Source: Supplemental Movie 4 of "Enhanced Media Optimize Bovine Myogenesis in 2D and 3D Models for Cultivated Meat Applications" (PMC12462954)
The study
The authors grow primary bovine myoblasts and compare a conventional low-serum differentiation medium with media containing small molecules (Forskolin and RepSox, with or without CHIR99021), in flat cultures and in 3D tissue-engineered muscle rings.

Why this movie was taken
It shows the conventional condition (DMEM with 2% horse serum, no bFGF, no small molecules) in the 3D format. Myoblasts from M. masseter were cast in a fibrinogen, thrombin and Matrigel gel in ring molds, moved after 24 h to 3D-printed silicone scaffolds, kept 48 h in myoblast medium, then switched to differentiation medium for up to 5 days. Contraction was assessed at days 4 and 5; which day this file shows is not stated. Single-panel, greyscale, transmitted-light view without fluorescent markers, on an inverted microscope. Contraction videos were recorded at 10-25 frames per second; the exact rate for this file, any playback change and the scale are not given. The frames carry no labels or clock.

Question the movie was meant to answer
Does the muscle ring tissue show any movement during the recording, and if so, where and with what timing?

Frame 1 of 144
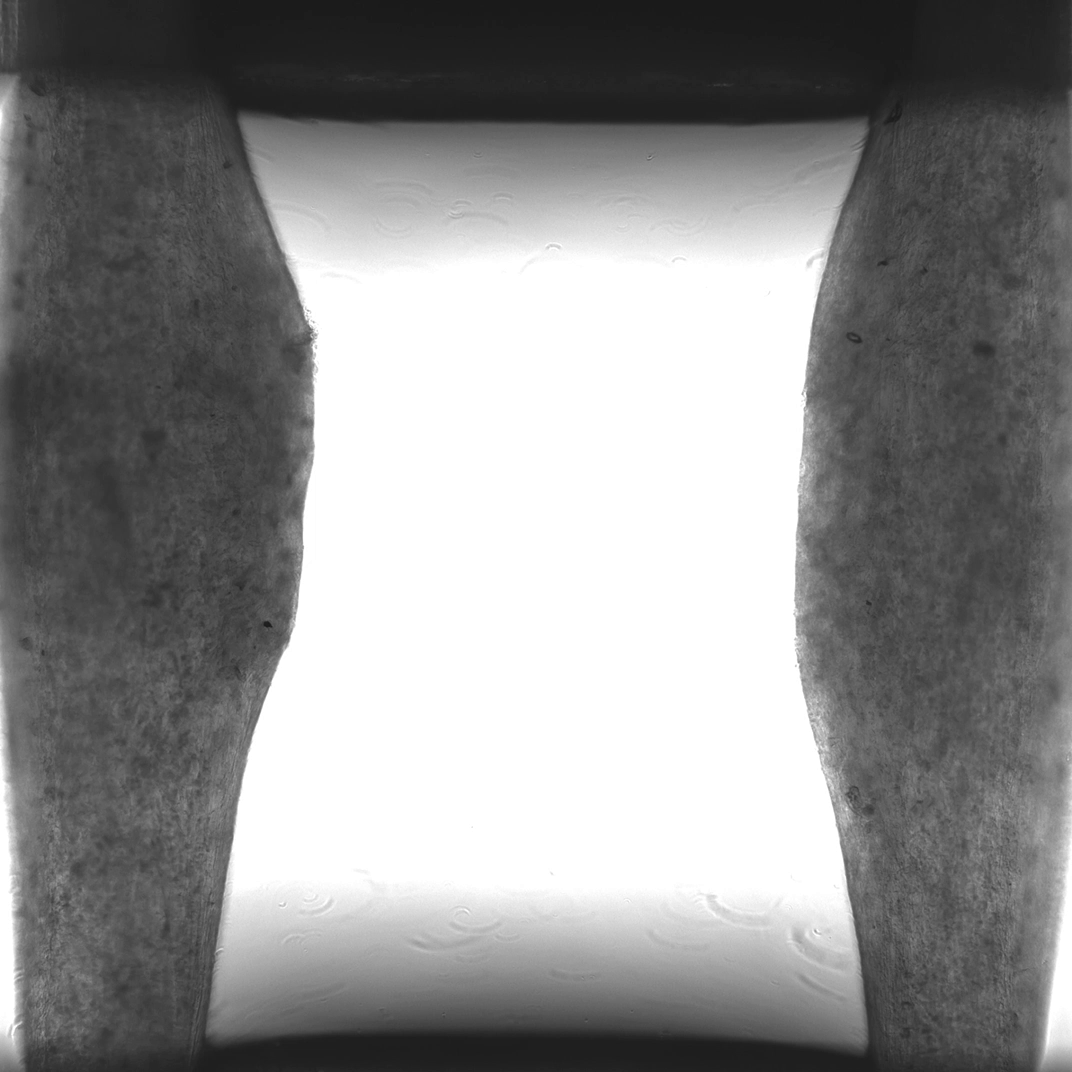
The muscle ring is a loop of bovine masseter myoblasts in a fibrin-Matrigel gel, and its two arms span the gap between dark silicone supports. The cells pull on the matrix and compact it, while the supports resist shortening, so tension builds along each arm. In muscle cultures generally, that tension aligns myoblasts, and mitogen withdrawal lets them leave the cell cycle and fuse into myotubes. A myotube twitches when depolarization releases calcium from the sarcoplasmic reticulum, calcium binds troponin, and myosin pulls on actin in assembled sarcomeres. Twitches last a fraction of a second, so a recording at 10-25 frames per second could catch them as brief, reversible shifts of tissue edges and texture.

The experiment asks whether low serum alone yields tissue mature enough to contract. Here both arms are intact, dense and anchored. Fine striations run lengthwise along the inner margins where the arms taper toward the supports, as expected where cells and fibrin align with the load, while the core of each arm is only weakly ordered. The arms bulge at mid-span, where even the margins are mottled, probably because cells there are thicker-packed or less aligned. Individual myotubes and sarcomeres cannot be resolved, and a single frame shows passive shape and standing tension, not contraction. The small dark inclusions and notched inner edges offer landmarks for detecting movement.

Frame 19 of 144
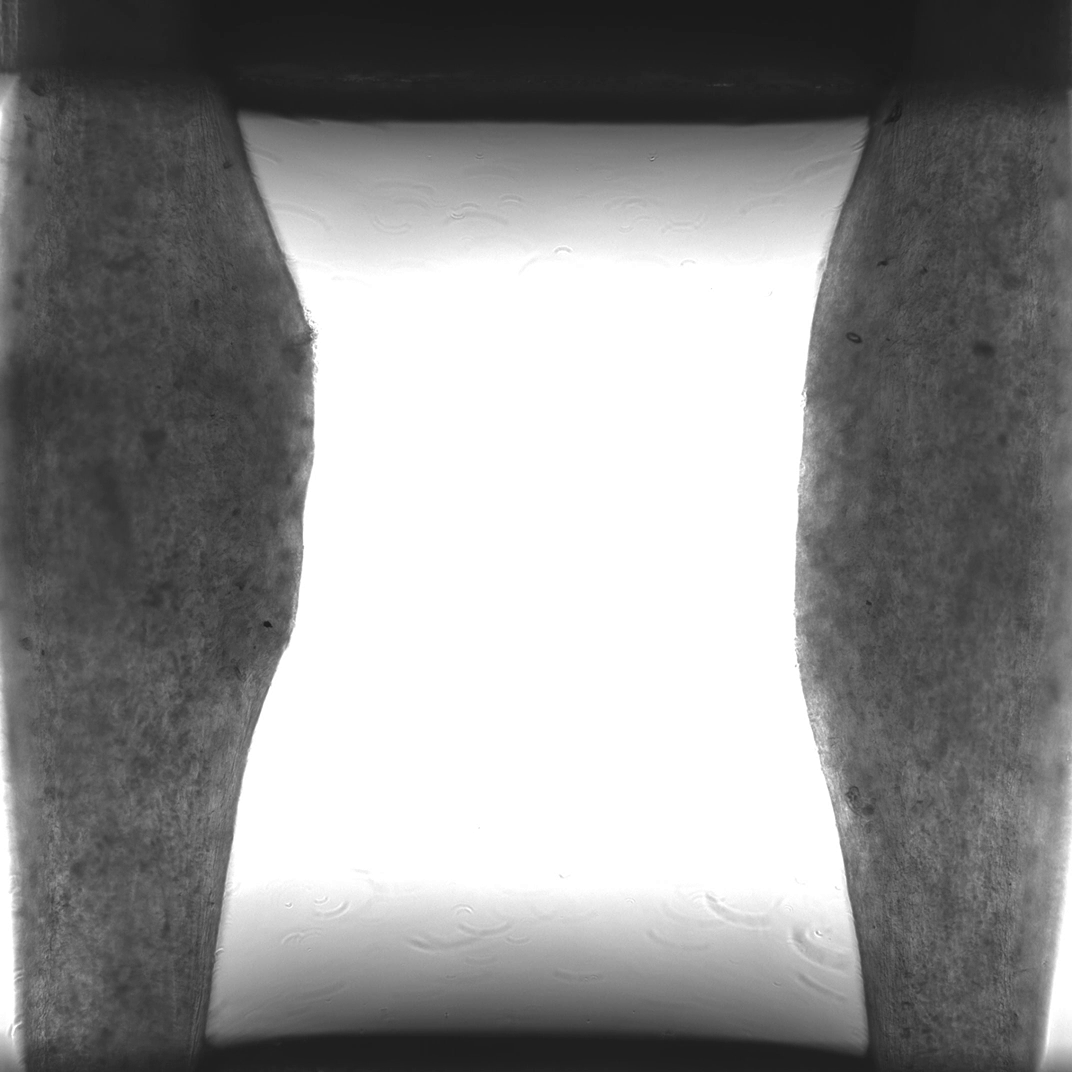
The muscle ring stays mechanically quiet over this interval. Both arms keep their outline, and the notched inner margin, the dark inclusions and the lengthwise striations near the supports hold their positions, with no shortening toward either support and no local twitch in the texture. Specks in the fluid between the arms drift slightly while the tissue does not, so the recording is live and the stillness belongs to the ring.

The arms are therefore probably holding a steady balance between cell and matrix tension and the resisting supports. If playback matches the stated rates, the interval covers only about 0.7-1.8 s, so a ring that twitches infrequently could simply be between contractions. The stillness also fits myotubes that are too few or immature, with incomplete sarcomeres or calcium handling, or mature ones that are not firing spontaneously. Contractions too small or too deep to move the visible tissue also remain possible.

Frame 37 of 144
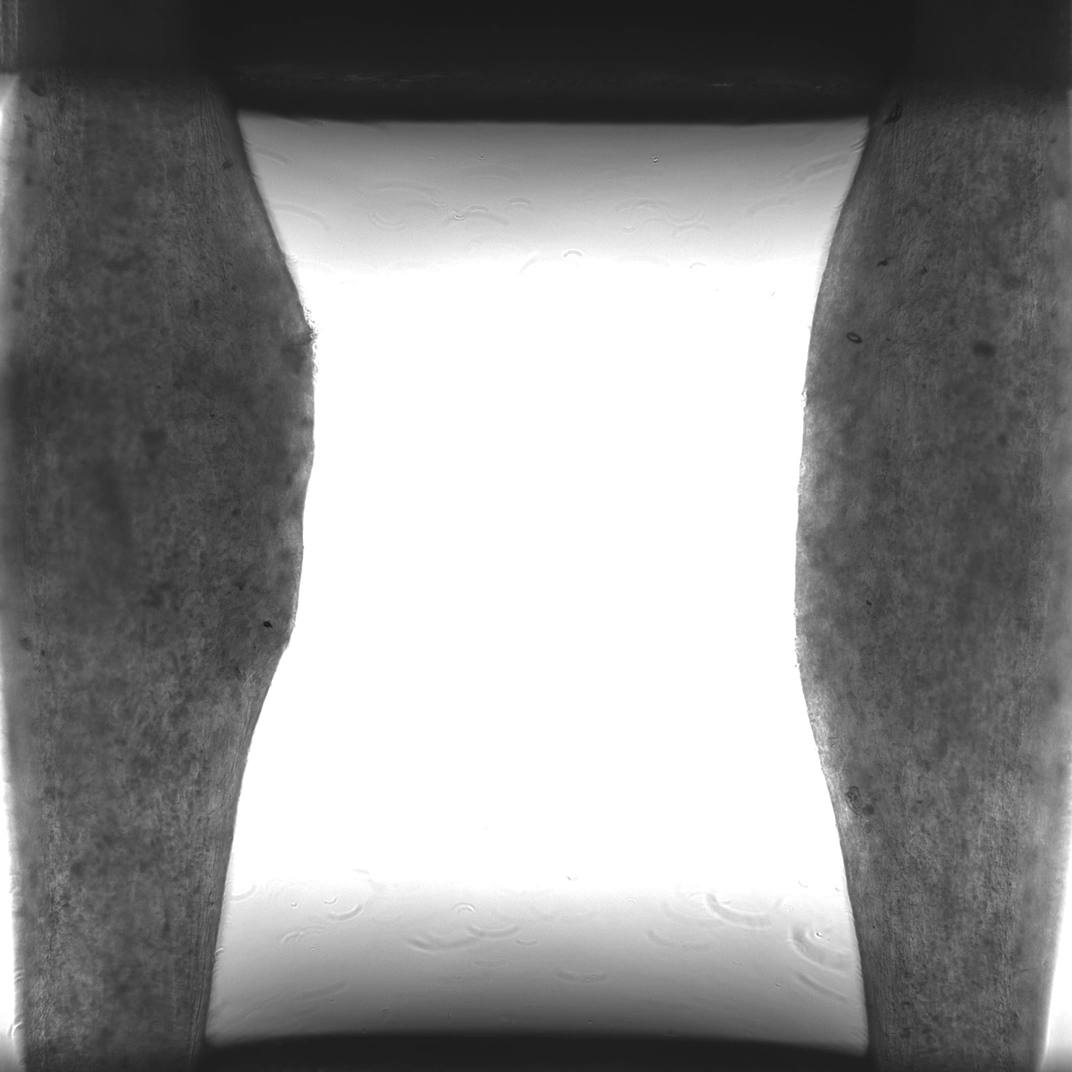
The muscle ring again stays still: neither arm shortens, and the inclusions, inner margins and lengthwise striations keep their positions, including along the arm examined most closely. Specks in the fluid between the arms keep drifting slowly in one direction, with no back-and-forth jolt of the kind a twitching arm might give the surrounding medium. The drift is therefore probably passive flow in the medium rather than flow driven by the tissue.

The ring has now been quiet for 36 frame intervals, about 1.4-3.6 s if playback matches the stated rates. That makes rapid, repeated twitching of the whole arm unlikely, but it does not exclude rare contractions or very small ones. Standing tension against the supports needs no sarcomere activity, since non-muscle actomyosin and the compacted matrix can sustain it. The taut shape therefore cannot tell immature myotubes from mature ones that are not firing.

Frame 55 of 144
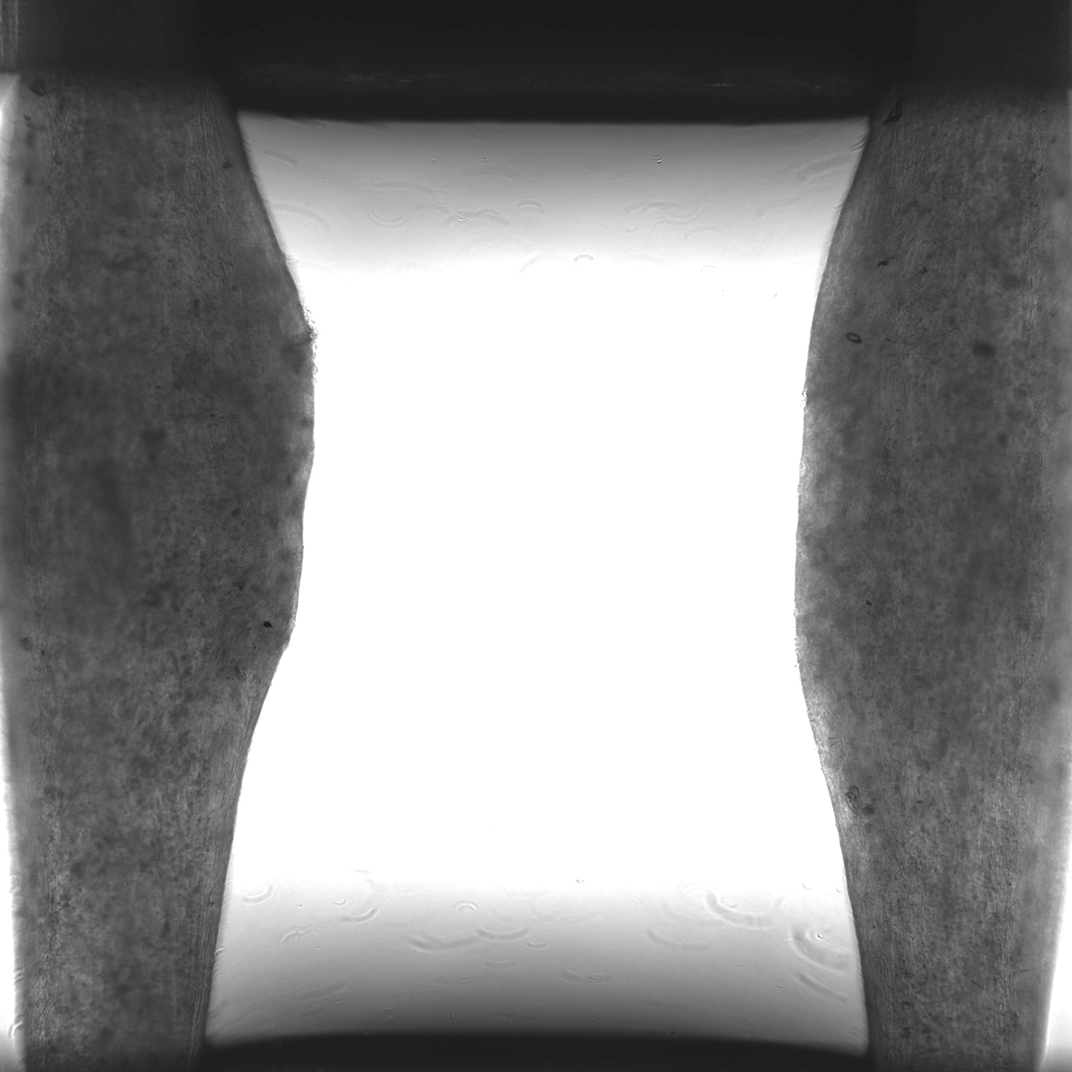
The muscle ring remains mechanically quiet: neither arm shortens, and the notched margin and dark inclusions in both arms hold their positions relative to the supports. The inclusions sit at several heights along the arms and none shifts, so I see no local contraction pulling one segment while stretching its neighbour, a pattern that could leave the total arm length unchanged. Specks in the fluid continue their slow one-way drift past the stationary tissue.

There is also no gradual creep since the first frame, which argues against a slow, sustained contraction or relaxation large enough to see. The balance between tissue tension and the supports is therefore steady over 54 frame intervals, about 2.2-5.4 s if playback matches the stated rates. Infrequent twitches remain possible, and without electrical stimulation or a calcium signal, this stillness cannot separate myotubes that are not being activated from myotubes unable to generate visible force.

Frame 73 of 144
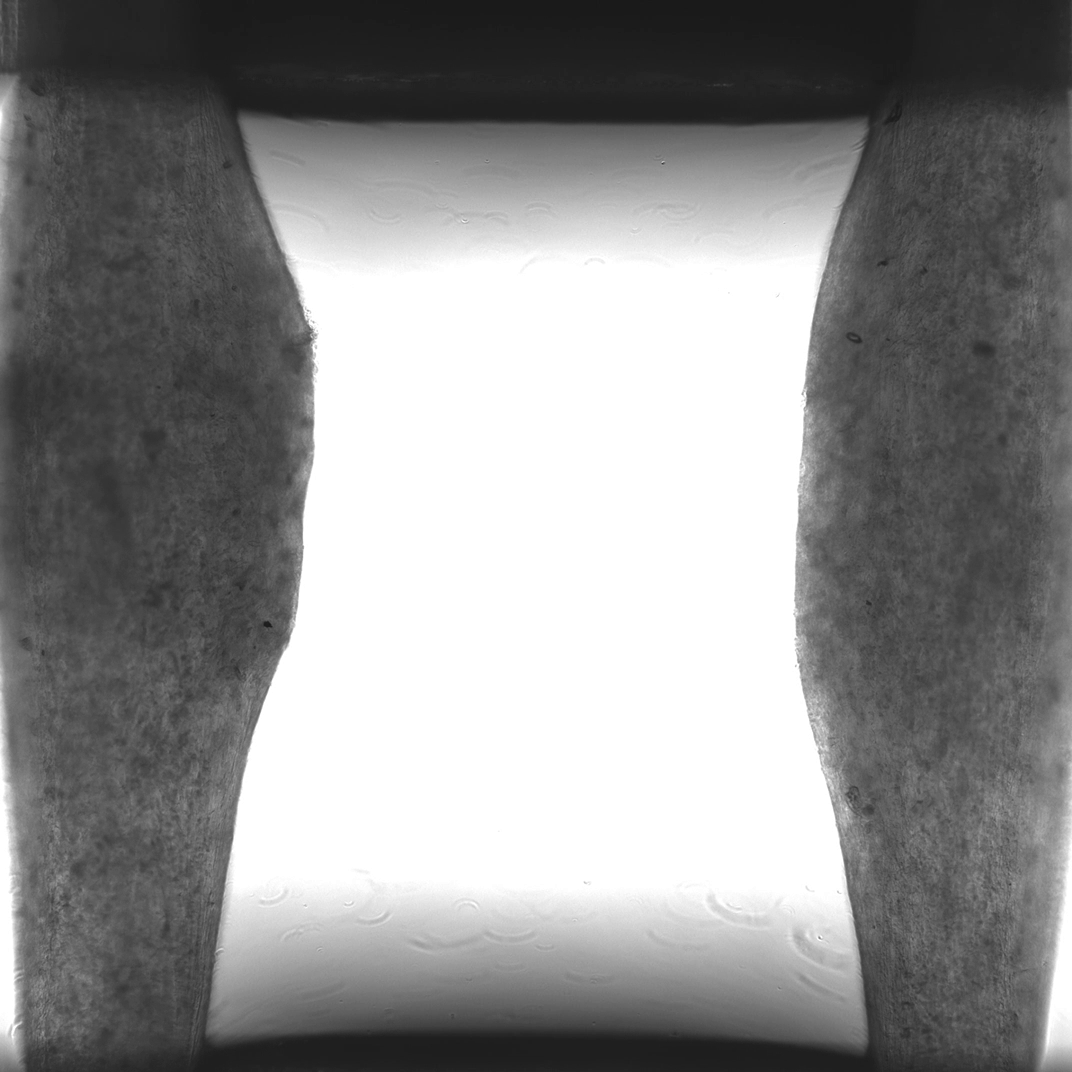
The muscle ring stays at rest through the midpoint of the recording. In the smoother-edged arm, the oval inclusion, its darker neighbours and the inner margin keep the same spacing and the same distance to the support, so the tissue neither shortens nor strains locally. The opposite arm's notched margin is equally fixed. Only specks in the medium move, continuing their slow one-way drift.

The ring has now shown no visible contraction over 72 frame intervals, about 2.9-7.2 s if playback matches the stated rates. That further weakens the idea of frequent, coordinated spontaneous twitching, which would need enough connected myotubes to fire and pull together. Isolated myotubes could still be active if the stiff matrix and their inactive neighbours absorb their force, but nothing here shows that. Low-serum tissue that is too immature to contract and mature tissue that is silent remain equally compatible with this view.

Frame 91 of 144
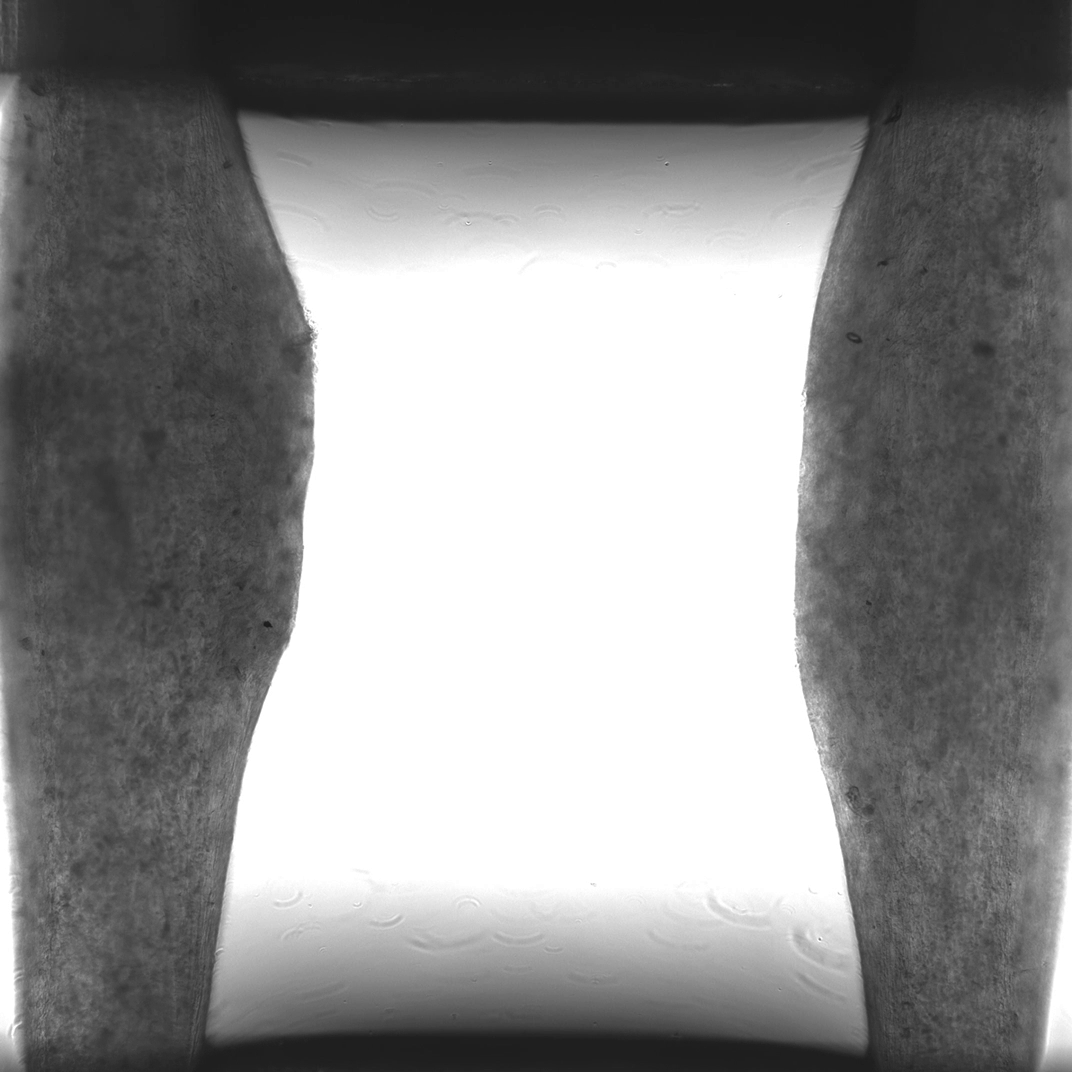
The muscle ring stays at rest. In the arm segment that tapers toward a support, the paired inclusions beside the inner margin, the margin itself and the lengthwise texture hold their positions throughout, and the opposite arm is equally still. This taper is informative because the arm's force passes through a narrower cross-section there, so a pull by the thicker mid-span would probably stretch it and shift those inclusions. I see no such stretch, while specks in the medium keep up their slow one-way drift.

The ring has now been quiet for 90 frame intervals, about 3.6-9 s if playback matches the stated rates. Any spontaneous contraction strong enough to move the tissue is therefore absent so far or spaced more widely than this. The cause, whether immature contractile machinery or lack of activation, remains unresolved.

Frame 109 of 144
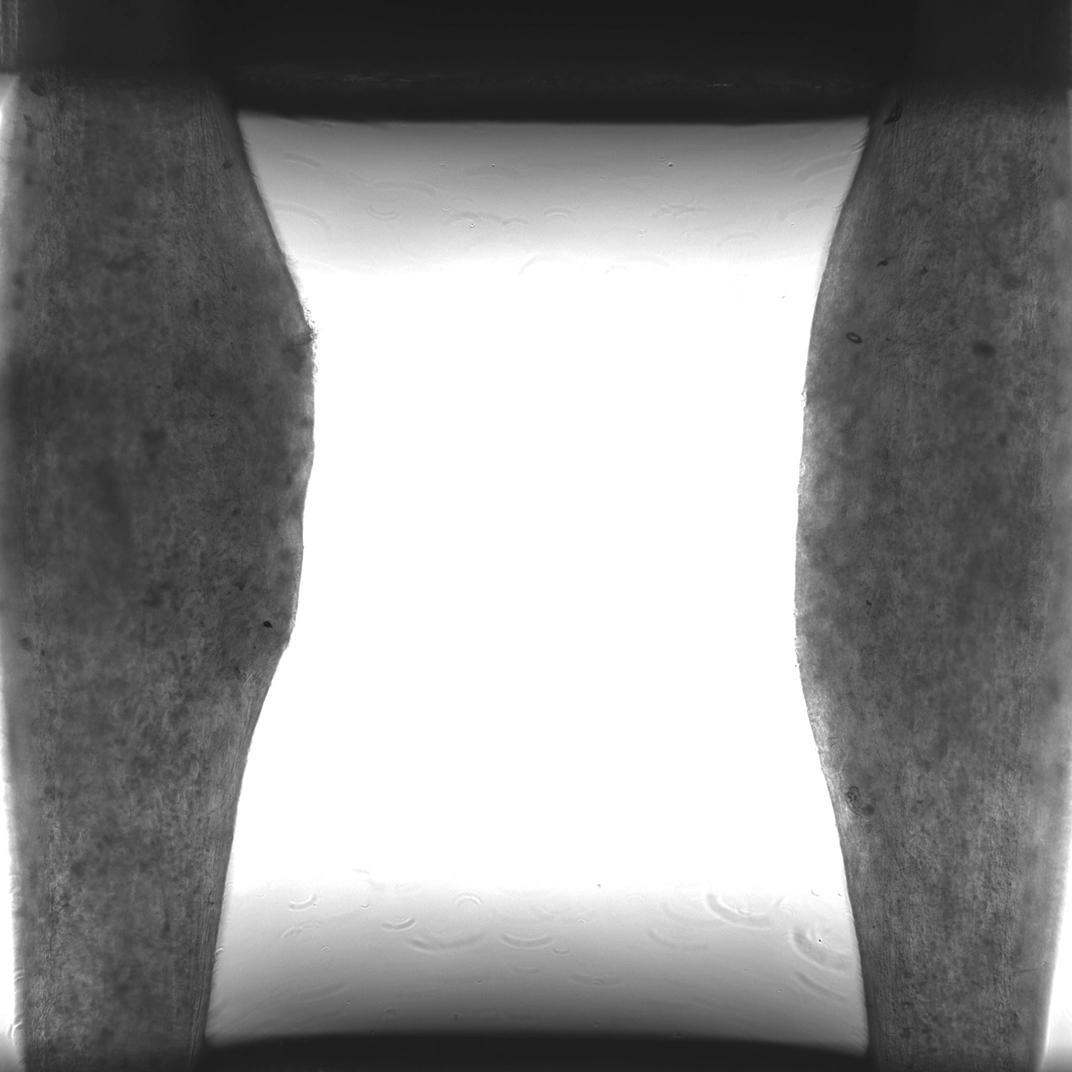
The muscle ring still shows no contraction. Where one arm narrows into its support, the margin, the oval inclusion and its darker neighbours keep their spacing and their distance from the support, and the opposite arm's notch is equally fixed. Lengthwise striations follow the inner margin of this taper, so any aligned myotubes here would pull along the arm's axis, the direction in which shortening should be easiest to detect. The anchorage does not slip or yield either, so the standing tension stays balanced. Specks in the medium continue their slow one-way drift.

The quiet period now spans 108 frame intervals, about 4.3-10.8 s if playback matches the stated rates. That makes regular spontaneous twitching at intervals of a few seconds unlikely, at least at a strength that moves the tissue. It still does not show whether the myotubes lack working sarcomeres or simply are not being excited.

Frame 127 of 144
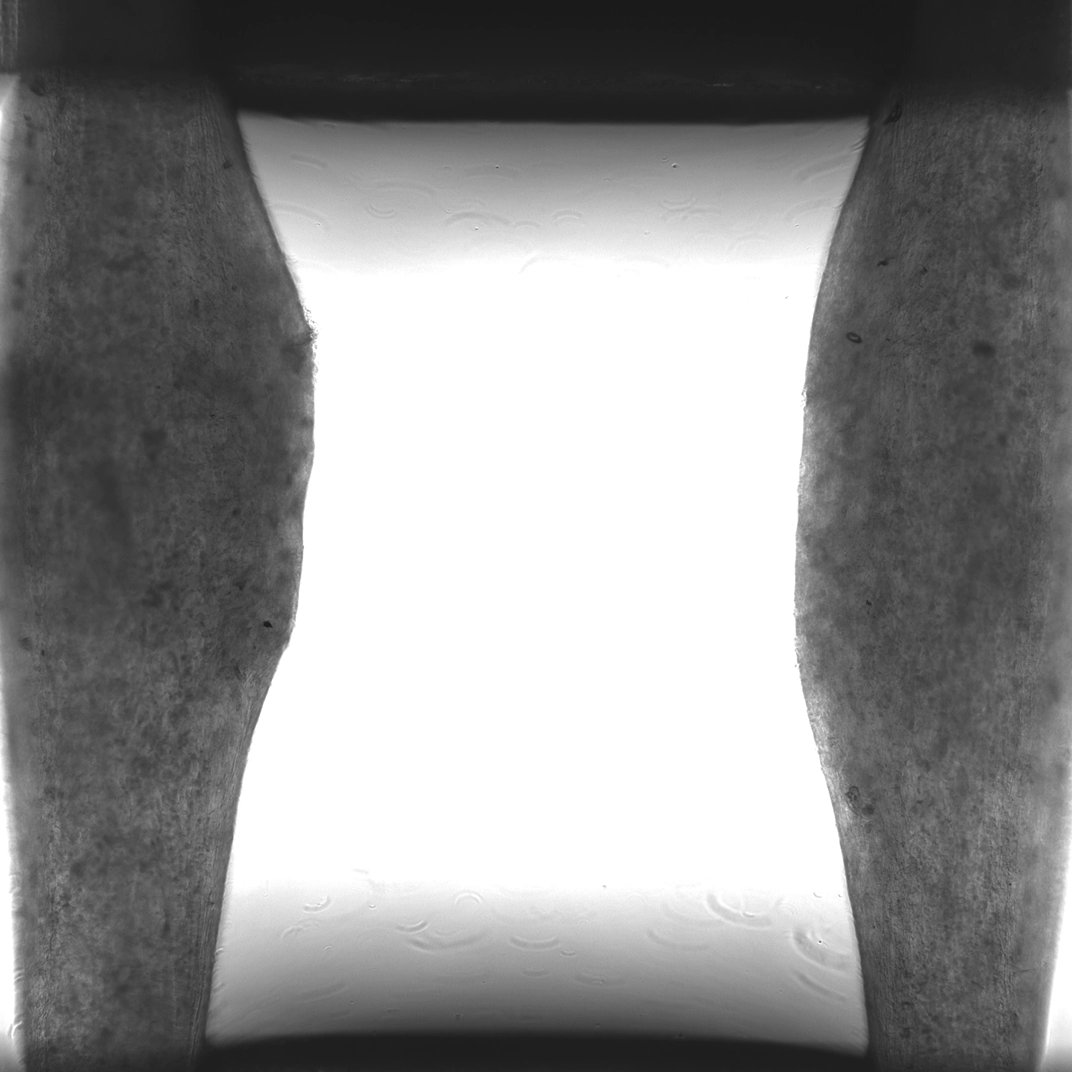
The muscle ring remains at rest, with no shortening or local twitch in either arm. From the mid-span bulge to the narrower segment of one arm, the small inclusion, the paired inclusions beside the inner margin and the margin itself keep their spacing. The thick and thin parts are therefore not exchanging length, as they might if myotubes in one pulled against passive tissue in the other. Some specks in the medium still creep slowly in one direction while the opposite arm's notch stays fixed.

No contraction has been seen over 126 frame intervals, about 5-12.6 s if playback matches the stated rates. No single frame departs from the resting shape, so even a twitch lasting only a frame or two would have to be too weak or too deep to move the visible tissue. The ring probably holds a steady passive and non-muscle tension. Whether its myotubes lack working sarcomeres or are simply not excited would need stimulation or calcium imaging to tell.

